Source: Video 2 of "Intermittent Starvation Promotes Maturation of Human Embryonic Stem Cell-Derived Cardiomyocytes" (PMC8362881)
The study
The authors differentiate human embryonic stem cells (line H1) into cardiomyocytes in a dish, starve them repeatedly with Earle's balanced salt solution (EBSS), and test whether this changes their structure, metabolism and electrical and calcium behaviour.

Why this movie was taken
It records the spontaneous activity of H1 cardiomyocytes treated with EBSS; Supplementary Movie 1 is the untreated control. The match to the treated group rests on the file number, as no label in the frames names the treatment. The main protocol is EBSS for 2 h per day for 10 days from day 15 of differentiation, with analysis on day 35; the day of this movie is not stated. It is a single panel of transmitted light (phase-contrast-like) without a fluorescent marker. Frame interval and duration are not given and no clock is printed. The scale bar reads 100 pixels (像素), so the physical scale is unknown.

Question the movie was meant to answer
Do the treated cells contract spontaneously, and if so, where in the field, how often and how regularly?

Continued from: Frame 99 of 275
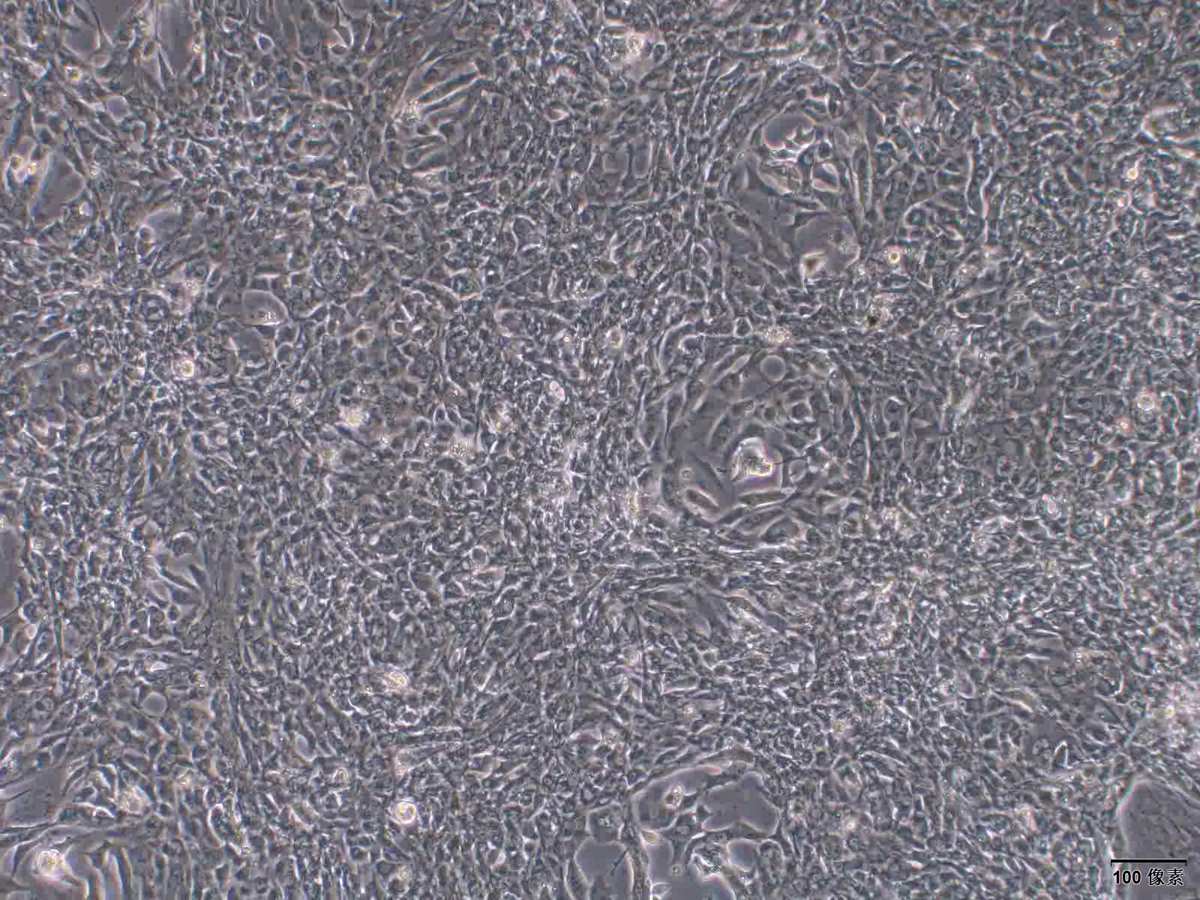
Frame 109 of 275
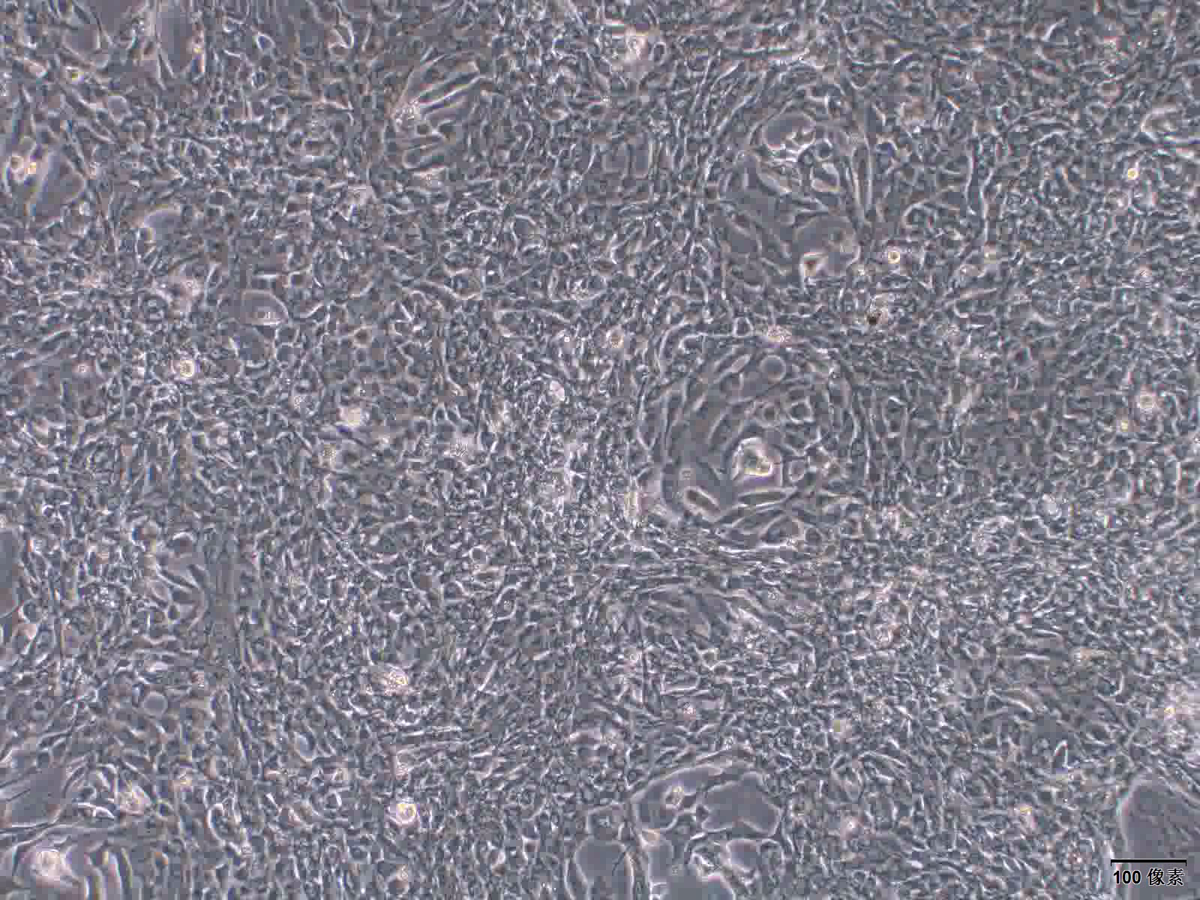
The sheet completes its relaxation at about frame 100 and rests through frame 109. Regions next to the ringed island and on the far side of the field have both returned to their resting shape.

The packed patches come back to the same positions as before the beat, so the contraction was elastic and left no permanent rearrangement. Cell contacts and adhesions evidently carry the load without slipping, at least to the precision of these frames. That both ends of the field took part in the same beat argues against isolated contractile islands and for a connected sheet. In other hiPSC-derived sheets, one excitation sweeps the layer while contraction starts at several sites, giving one synchronous movement (PMC7511828); the present field is consistent with that, but its excitation is not recorded. The sheet is now in diastole, with pacemaker depolarisation probably under way.

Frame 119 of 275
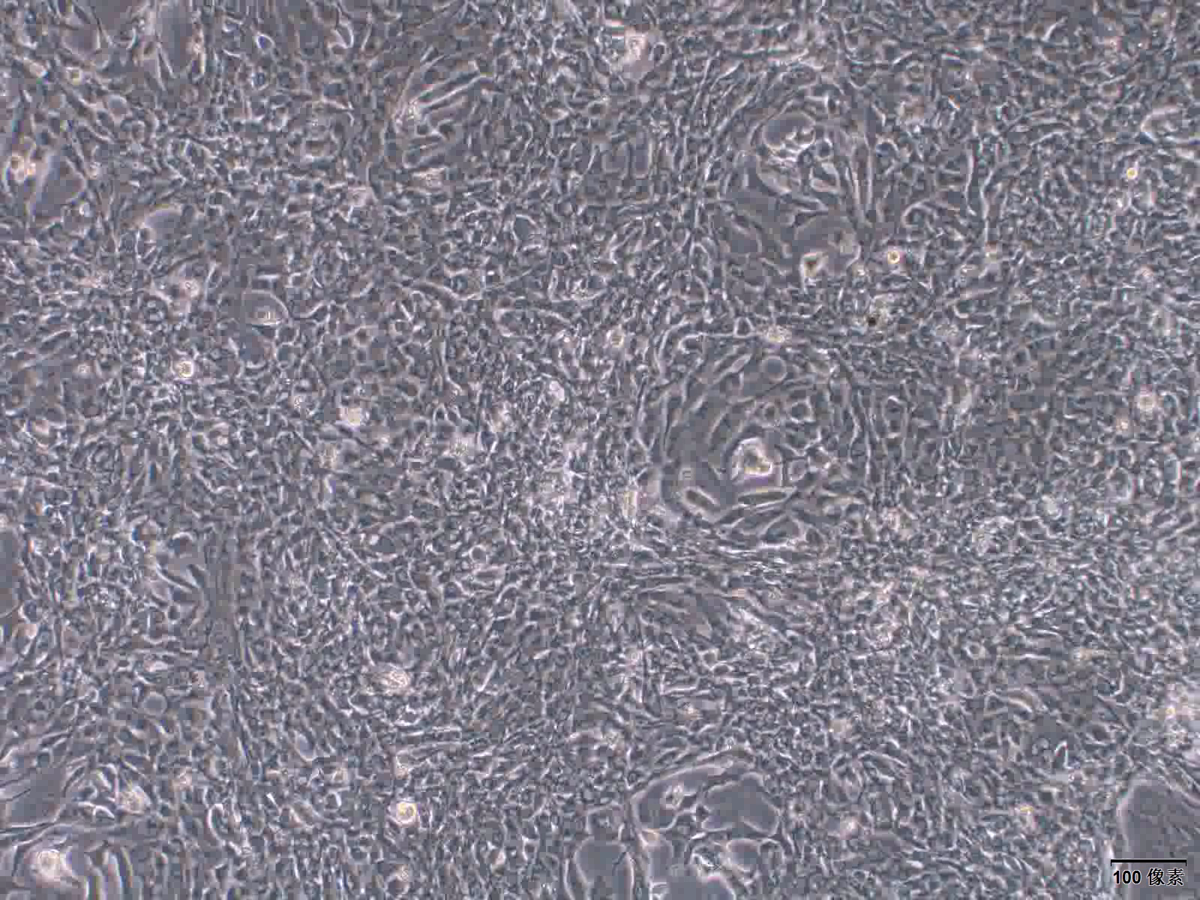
The sheet begins a second contraction at about frame 115, after resting since frame 100. Packed patches draw inward along the same directions as in the previous beat, and by frame 119 they have covered about half the excursion. The ringed island and the slender cells on its side toward the large flat cells are again pulled wider.

The slender cells move strongly, yet their region lengthens. They are probably being stretched by shortening neighbours more than contracting themselves; movement alone cannot distinguish a fibroblast-like cell from a weak myocyte. The onset comes about 50 frames after the previous one, and the resting pause is roughly half the earlier one. Pacemaking in this sheet is therefore repetitive but not strictly fixed. Variation in interbeat interval is well known in human embryonic stem cell-derived cardiomyocytes (PMC6773847), and here the change falls on the pause, where pacemaker drive acts.

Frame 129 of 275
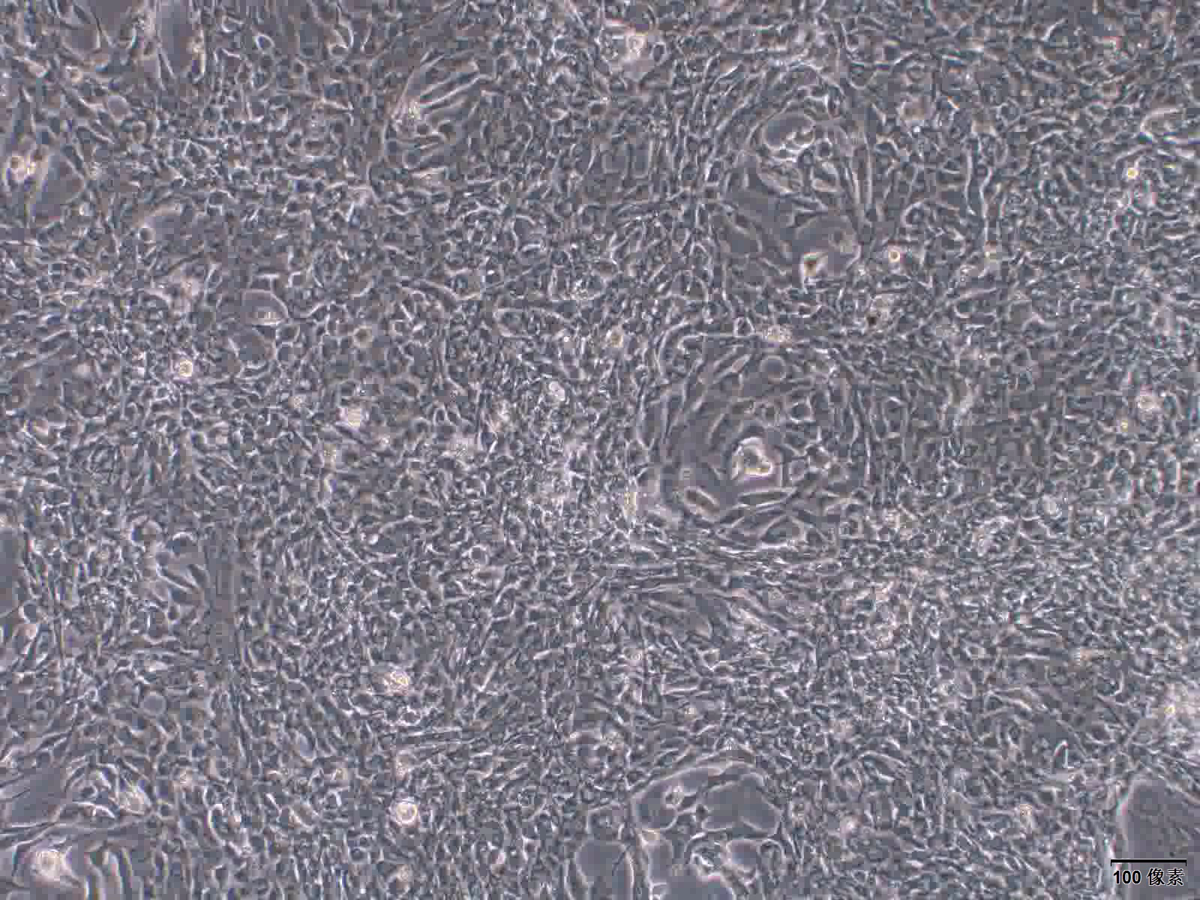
The sheet reaches full contraction by frame 120 and holds it through frame 129. Packed patches reach the same positions, to within a few percent, as at the peak of the previous beat, and the ringed island is stretched to the same extent.

Such repeatable amplitude means that each excitation recruits much the same set of myocytes and that their force does not fade from one beat to the next. It argues against alternating strong and weak beats, which in other cardiac cells can arise when the sarcoplasmic reticulum does not refill in time. The treated cells evidently restore enough calcium and ATP during the shortened pause to produce an equal contraction, though neither is measured. Softening of fine texture is confined to the compressed image. The hold again lasts many frames, so it is a regular part of this sheet's beat.

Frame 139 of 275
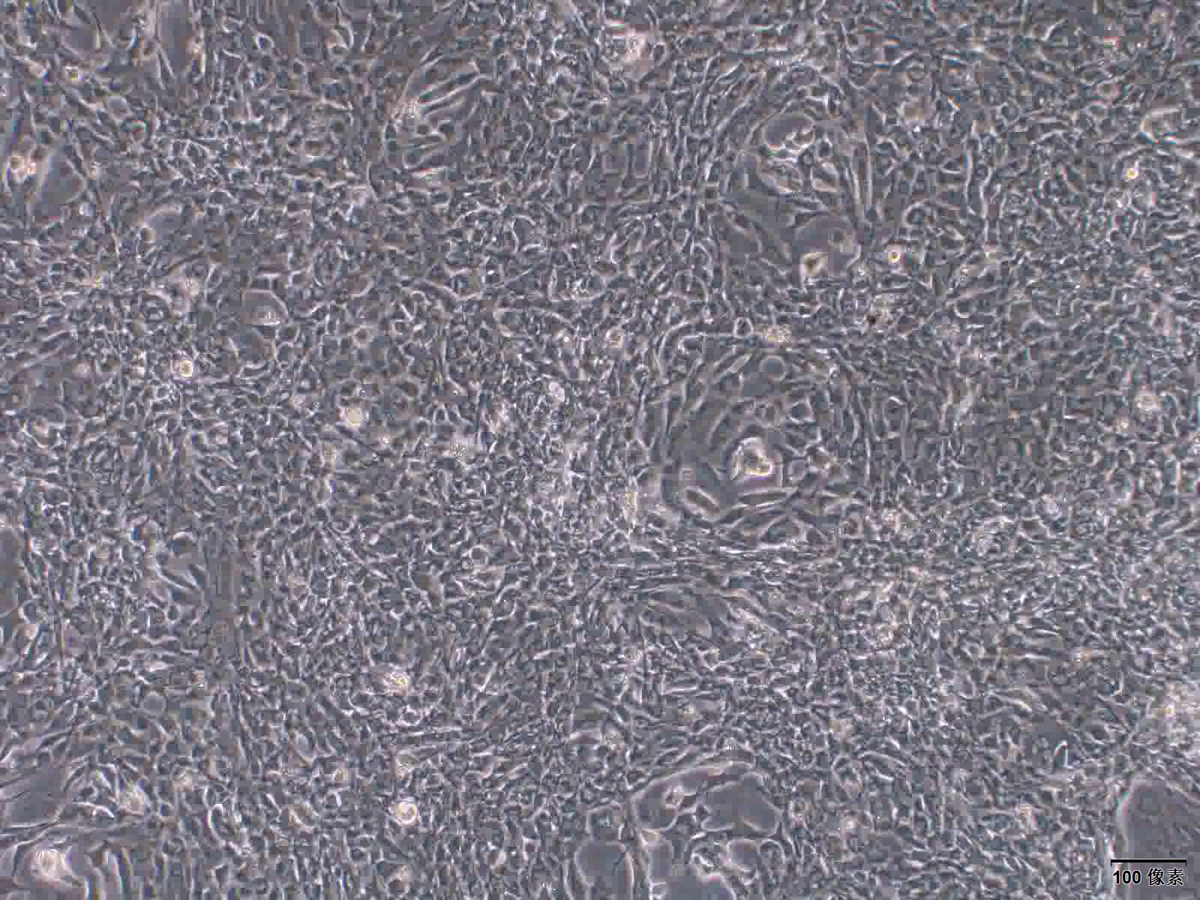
The sheet stays contracted from frame 129 and only begins to ease by frame 139. Packed patches remain drawn in and the ringed island remains stretched, with less than a tenth of the displacement given back; the sharper texture is a compression refresh.

Stillness here is active: myocytes must keep spending ATP on cross-bridge cycling to hold their neighbours stretched. Because the earlier contraction was followed by full relaxation, the hold is a long twitch and not the lasting contracture that calcium overload or severe ATP loss can cause. The first gradual easing suggests that calcium removal is starting to exceed its supply. In other cardiomyocytes this follows repolarisation, as L-type channels close and SERCA refills the store, but neither voltage nor calcium is visible here. The early easing is slow compared with the onset, as in the previous beat.

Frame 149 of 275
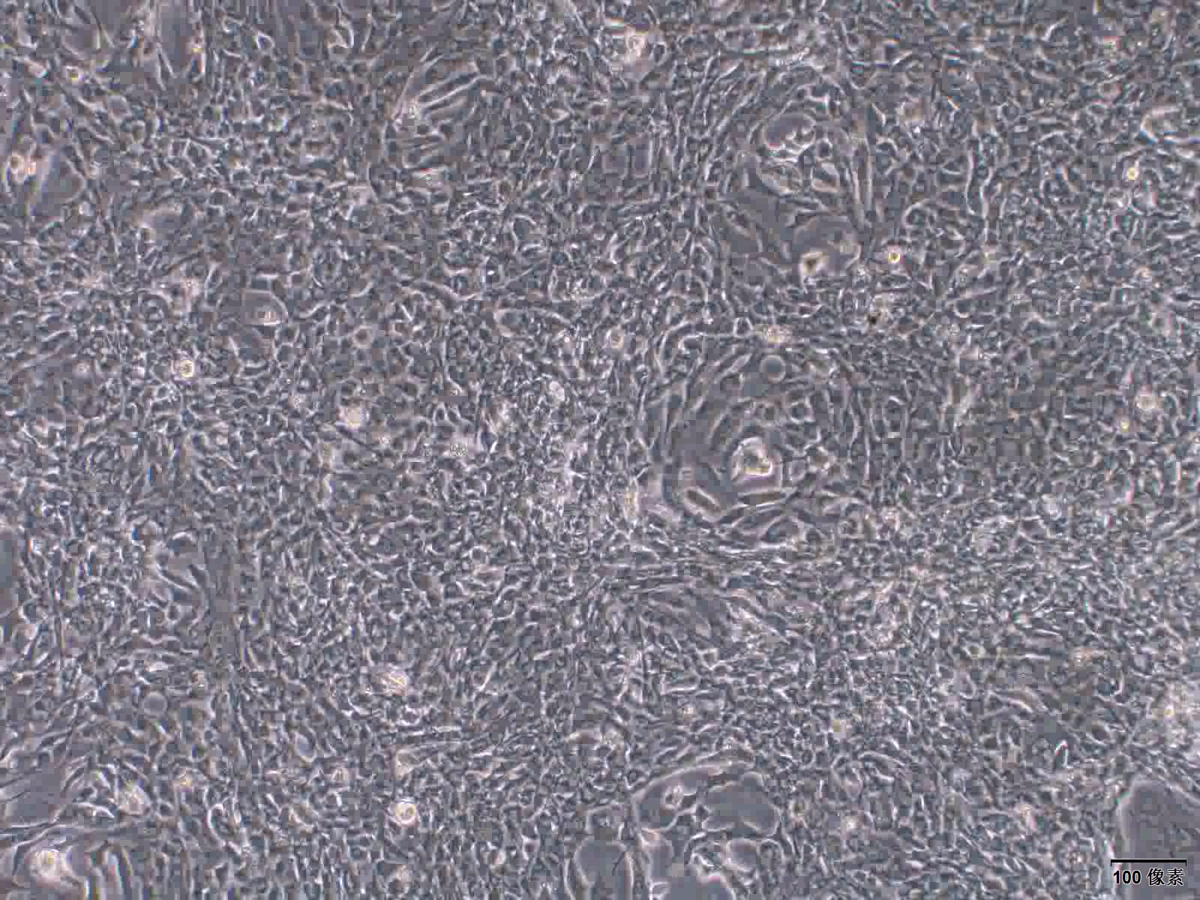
The sheet relaxes between frames 139 and 149, giving back about two-thirds of its displacement. Packed patches spread, and the ringed island and the slender cells beside it are released from stretch, with all regions passing the midpoint within a few frames of one another.

Relaxation in step across the field implies that the cells repolarise and clear calcium on a similar schedule, or that mechanical ties make early and late cells release together; the movie cannot separate the two. The contracted phase, measured between the midpoints of contraction and relaxation, lasted about 26 frames, almost exactly as in the previous beat. Contraction duration is thus stable even though the pause beforehand had halved. In other stem cell-derived cardiomyocytes action potential duration and calcium removal set twitch length, while pacemaker currents set the pause, so this sheet's rhythm probably varies through its drive to threshold more than through its contractile machinery.

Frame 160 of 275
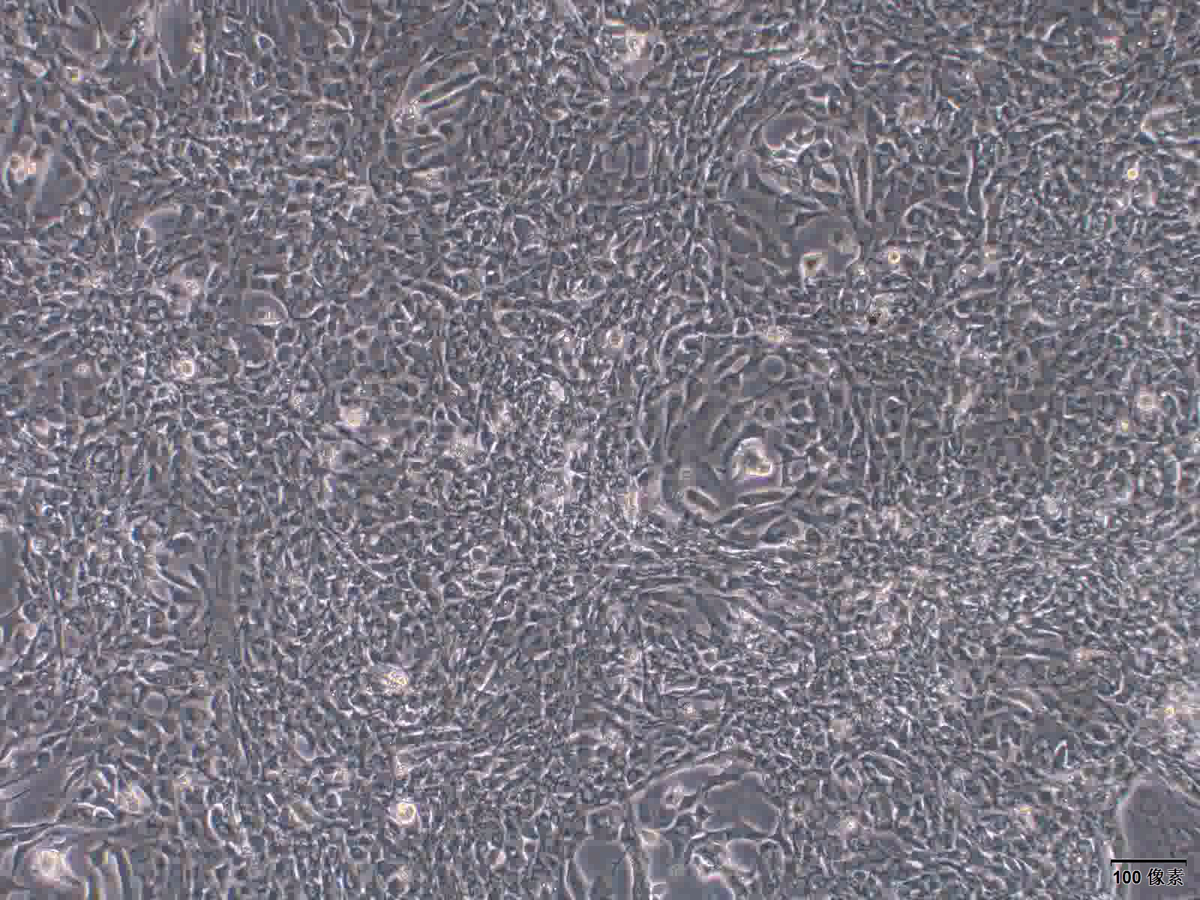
The sheet completes its relaxation at about frame 150 and rests through frame 160. Packed cells, the slender cells and the edge of the large flat cell beside the scale bar then keep their spacing, and crisper borders only reflect a compression refresh.

The resting shape is again the same as before the beat, with no slow build-up of shortening. This indicates that tension falls fully between beats, so calcium removal keeps pace with this rhythm. In other cardiomyocytes incomplete removal raises diastolic tension and leaves tissue partly shortened; nothing of that kind is seen. The cells nearest the large flat cells move least during beats, probably because these spread cells are firmly attached and do not contract. The present pause should let the sarcoplasmic reticulum refill and pacemaker currents act, but both steps are inferred from other work.

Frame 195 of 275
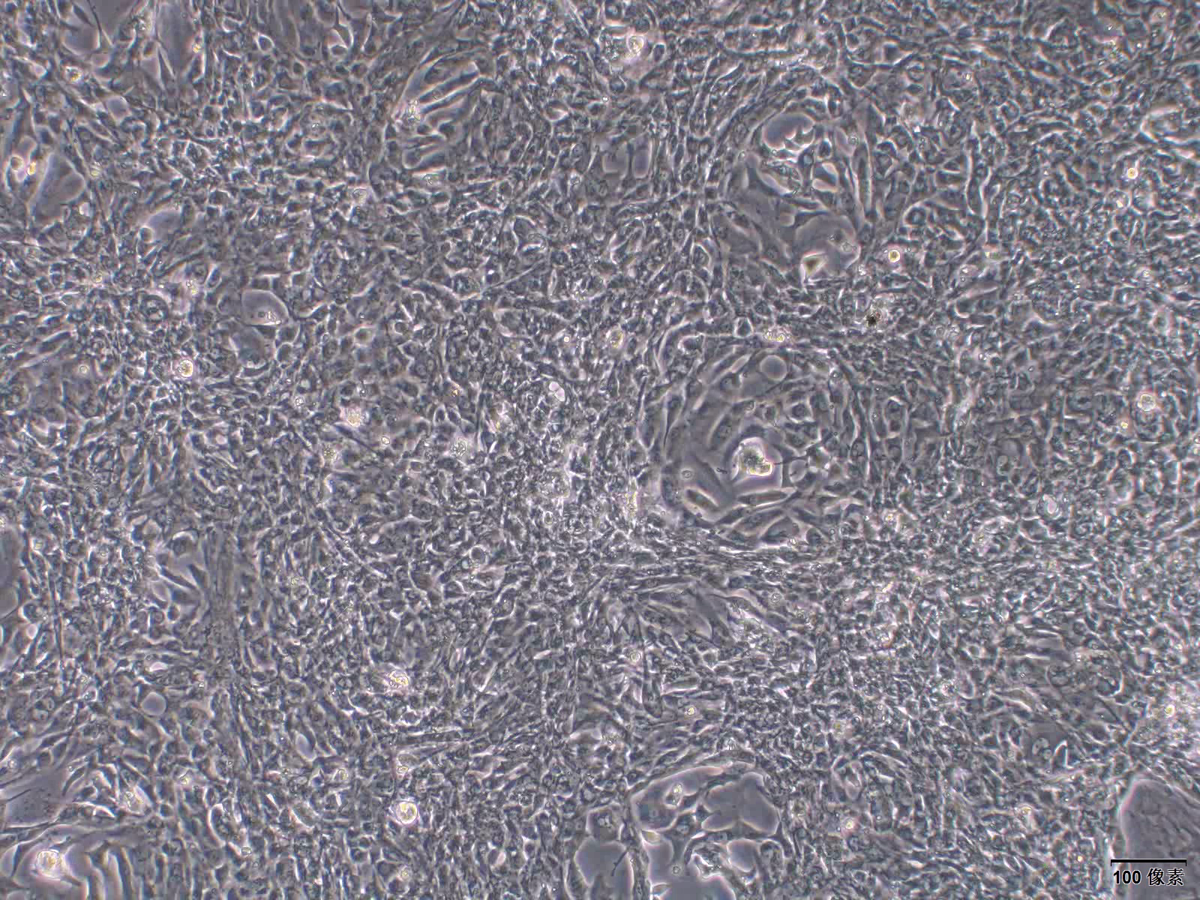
The sheet rests until about frame 172, contracts again from frame 173 to full displacement by frame 180, and has just begun to ease at frame 195. Packed patches draw inward along the same directions as in earlier beats while the ringed island and the slender cells beside it are stretched.

The onset comes about 58 frames after the last one, so the interval has lengthened again while amplitude stays equal. The same patches shorten each time, which suggests a fixed arrangement of myocytes among passive cells and a stable route of excitation. The order in which patches start is also similar between beats, but small early movements are partly hidden by compression, so this cannot serve as a conduction map.

The sharper view shows cells still joined edge to edge under repeated load, with no new gaps or rounding. Starvation-induced autophagy may have remodelled mitochondria or sarcomeres inside them, but the outlines do not report it.

